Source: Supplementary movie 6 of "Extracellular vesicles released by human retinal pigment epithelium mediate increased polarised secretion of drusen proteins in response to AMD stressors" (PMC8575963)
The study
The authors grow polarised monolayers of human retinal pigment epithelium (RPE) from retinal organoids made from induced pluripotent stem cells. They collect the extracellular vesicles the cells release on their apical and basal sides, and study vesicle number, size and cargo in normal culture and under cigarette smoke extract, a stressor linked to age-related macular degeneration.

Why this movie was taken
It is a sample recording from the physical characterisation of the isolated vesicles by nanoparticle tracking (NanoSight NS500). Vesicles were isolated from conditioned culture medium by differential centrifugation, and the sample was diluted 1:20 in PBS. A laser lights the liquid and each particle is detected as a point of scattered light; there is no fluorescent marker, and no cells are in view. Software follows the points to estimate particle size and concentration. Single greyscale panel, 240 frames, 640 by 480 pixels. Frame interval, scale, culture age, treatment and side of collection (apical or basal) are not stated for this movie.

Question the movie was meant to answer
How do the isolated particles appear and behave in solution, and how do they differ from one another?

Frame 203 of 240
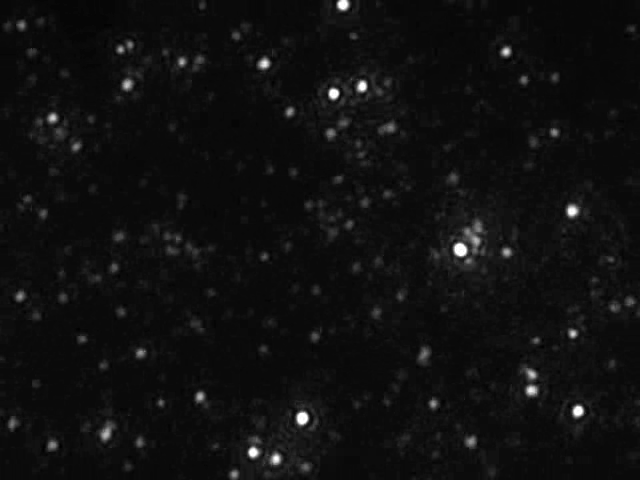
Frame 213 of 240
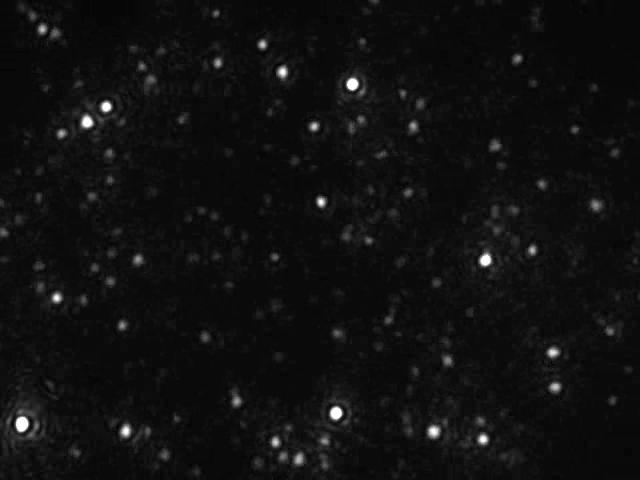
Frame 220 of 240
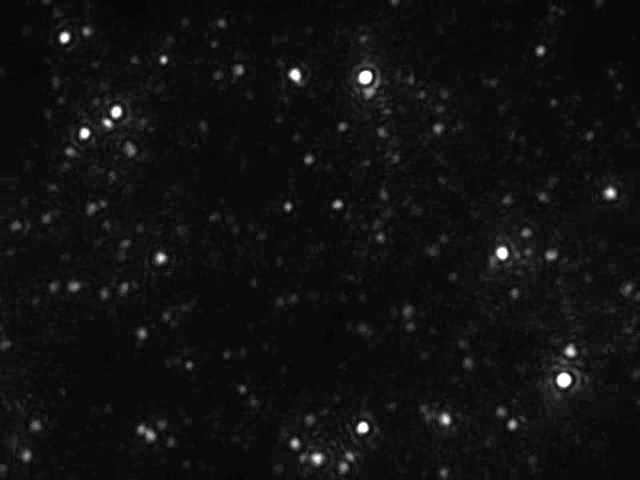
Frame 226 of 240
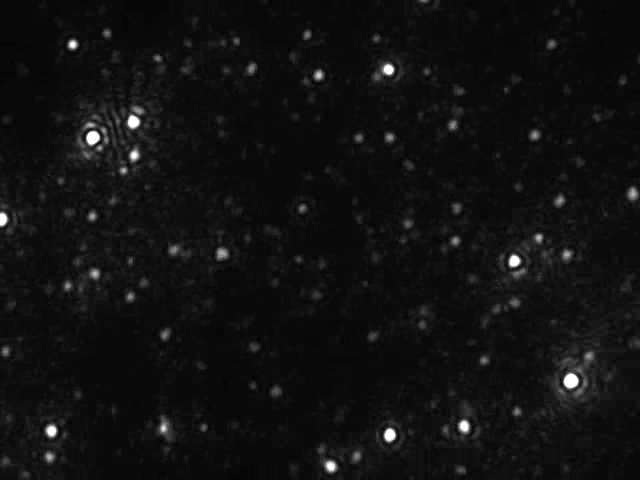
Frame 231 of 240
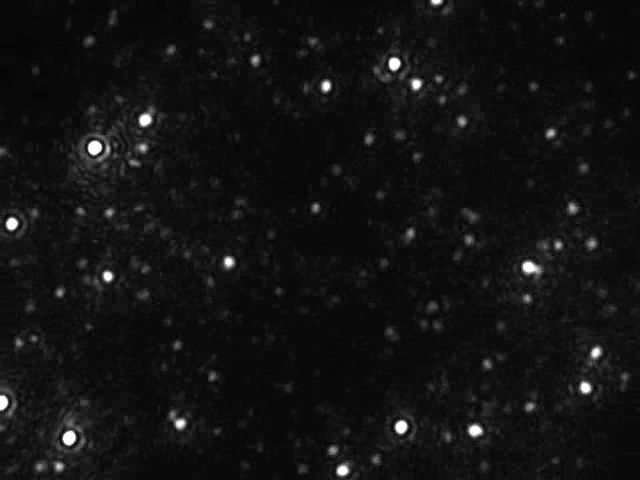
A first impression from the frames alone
One probable particle blinks strongly and repeatedly for about 40 frames. Seen in frames: linking positions across the sheets, the flaring particle at the upstream edge and the later lower-left flarer look like the same object on one smooth path. It is bright at 199, weak at 203, very bright at 205, weak at 212, very bright and ringed at 213, weak at 219-220, moderate at 226, very bright at 231, weaker at 233-235 and bright at 240. The notes treated these as separate events. Recurrence would make blinking a lasting property of the particle, because rupture would not reverse. Slow diffusion through focus is a poor fit to a change within one frame (212 to 213). Established knowledge: rotation slows with particle volume, so a small near-spherical vesicle should average out within a frame. Inference: the candidates are a large asymmetric particle, a small aggregate, a flexible doublet, or two unresolved scatterers whose light interferes. Blink statistics might flag non-spherical or aggregated material that NTA otherwise reports as a single vesicle.

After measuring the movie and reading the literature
Some vesicle-sample particles blink while others shine steadily
One bright particle in a vesicle sample really does brighten and dim several-fold from frame to frame while drifting across the view, but about a quarter of the brighter particles in the same movie do so too, and tumbling of irregular or joined particles is a likely but untested and familiar cause.

The tests that would settle the cause are missing: no beads, dilution, detergent, polarised light or second tracking recording, and the shutter is unreported. What follows separates what is seen from what is inferred.

SEEN. The first reader suspected from sparse stills that several flares at the left edge were one blinking particle. Viewing all 44 frames confirms it for this one particle. A single compact spot can be followed from frame 197 to 240 without a gap, moving about 90 pixels with the flow. Its brightness changes at least five-fold, a lower bound because bright frames saturate. It changes more than two-fold on 11 of 43 steps, with little memory between frames. Dim images stay compact and other bright particles do not dim with it. Focus, laser flicker and hand-over are therefore poor explanations, and repeated recovery argues against rupture.

It is not exceptional. In this movie 41 of 153 bright tracks flicker that often on more than a fifth of steps; removing crowded steps leaves 33 of 129. Image strips show strong blinkers and a bright particle that never dips in the same liquid. Flicker forms a continuous tail, not a separate class, and among the very brightest tracks, where clipping hides changes, only 4 of 35 pass.

INFERRED. The best explanation is ordinary tumbling of an uneven or joined particle whose sideways scattering depends on orientation. In favour, flickering tracks as a group diffuse somewhat more slowly than steady ones (3.26 vs 4.11 px2 per frame, p=0.003). Against, the named particle is not slow: its 3.48 matches its brightness class, so the prediction of slow translation failed for it. Whether a small particle should average out within a frame cannot be decided: the software allows shutters from 0.47 to 50 ms, and the motion-blur signs disagree, negative covariance for bright tracks but positive for the target. Interference between linked scatterers or with neighbours' halos is not fully excluded.

PRINT. The source paper uses the movie only as a sample of Brownian motion and reports size and concentration. Fig S4's images could not be opened, though its legend describes size and concentration plots. The nearest paper opened reads tumbling from scattered-light fluctuations of gold nanorods; another states that tracking cannot tell vesicle aggregates from large vesicles. What remains new is a count in one uncontrolled recording: real, physically ordinary, and at most a methodological hint.

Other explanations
(1) Two scatterers, tethered or sharing a spot, whose light interferes: about 20%. For: rings and fringes are visible around bright particles. Against: two free particles would separate by several pixels within a few frames, and this spot stays single for 44 frames. A rigidly linked pair merges with the best explanation.
(2) Movement through focus or the depth of the laser sheet: about 7% for the fast flicker. Against: up to 4.5x in one frame, compact dim images, in-plane steps of only 2-3 px. It probably explains the slow brightening and dimming of many other tracks (median lag-1 autocorrelation 0.55-0.73 in the brighter classes).
(3) Structured illumination or interference with a neighbour's halo: about 8%. Against: six tracks crossing the same region have 0.08 to 0.58 of steps above 2x, and flicker persists in isolated steps (33 of 129 tracks). Not fully excluded for the target: only 12 of its 43 steps are free of neighbours, 4 of which change more than 2x.
(4) Tracking hand-over: about 2%; frame-by-frame viewing shows none.
(5) Laser, camera, dropped frames or compression: about 2%; no common-mode signal.
(6) Rupture or swelling: about 1%; changes reverse repeatedly.

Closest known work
Nearest opened: PMC10339794. Tumbling of single freely diffusing gold nanorods makes scattered intensity fluctuate, and rotational diffusion is read from it. Same principle; differs in material (plasmonic metal), microsecond timescale and confocal detection.
PMC3760643 (opened at passages): EV sizing on NanoSight; says NTA cannot distinguish EV aggregates from large EVs; the searched passages do not describe blinking.
PMC10912601 (opened at passages): intensity fluctuations carry shape information; ensemble polarimetry, not vesicle tracking.
PMC6600421 (abstract; keyword search in a check found no flicker words): uses per-particle NTA intensity, not its fluctuation, to reveal aggregates.
PMC4021069 (opened): dark-field NTA; only a remark that metal particles do not blink.
PMC5429696 (abstract only): anisotropic discs change luminescence about three-fold on rotation.
What is left as new: a count of flickering tracks (41 of 153) in one label-free EV recording, with no control. Only titles and abstracts of open papers were searchable, so earlier description of NTA flicker elsewhere is possible.

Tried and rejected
First automatic tracking lost the target at frames 207-215 because rings and the image edge gave false peaks; replaced by visually seeded tracking. Common-mode change, duplicate frames, defocus and region effects were rejected as the main cause. Crowding and link swaps were tested by keeping only isolated steps; the fraction hardly changed (41/153 to 33/129). Results against the reading: target D is ordinary; overall D does not fall with brightness (rho=-0.08, p=0.14); no bimodal blinker class; among tracks with upper-quartile flux above 15,000, only 4 of 35 flicker on over 20% of isolated steps; motion-blur signs disagree between target and population. Absolute size is not claimed because scale and frame interval are unknown.

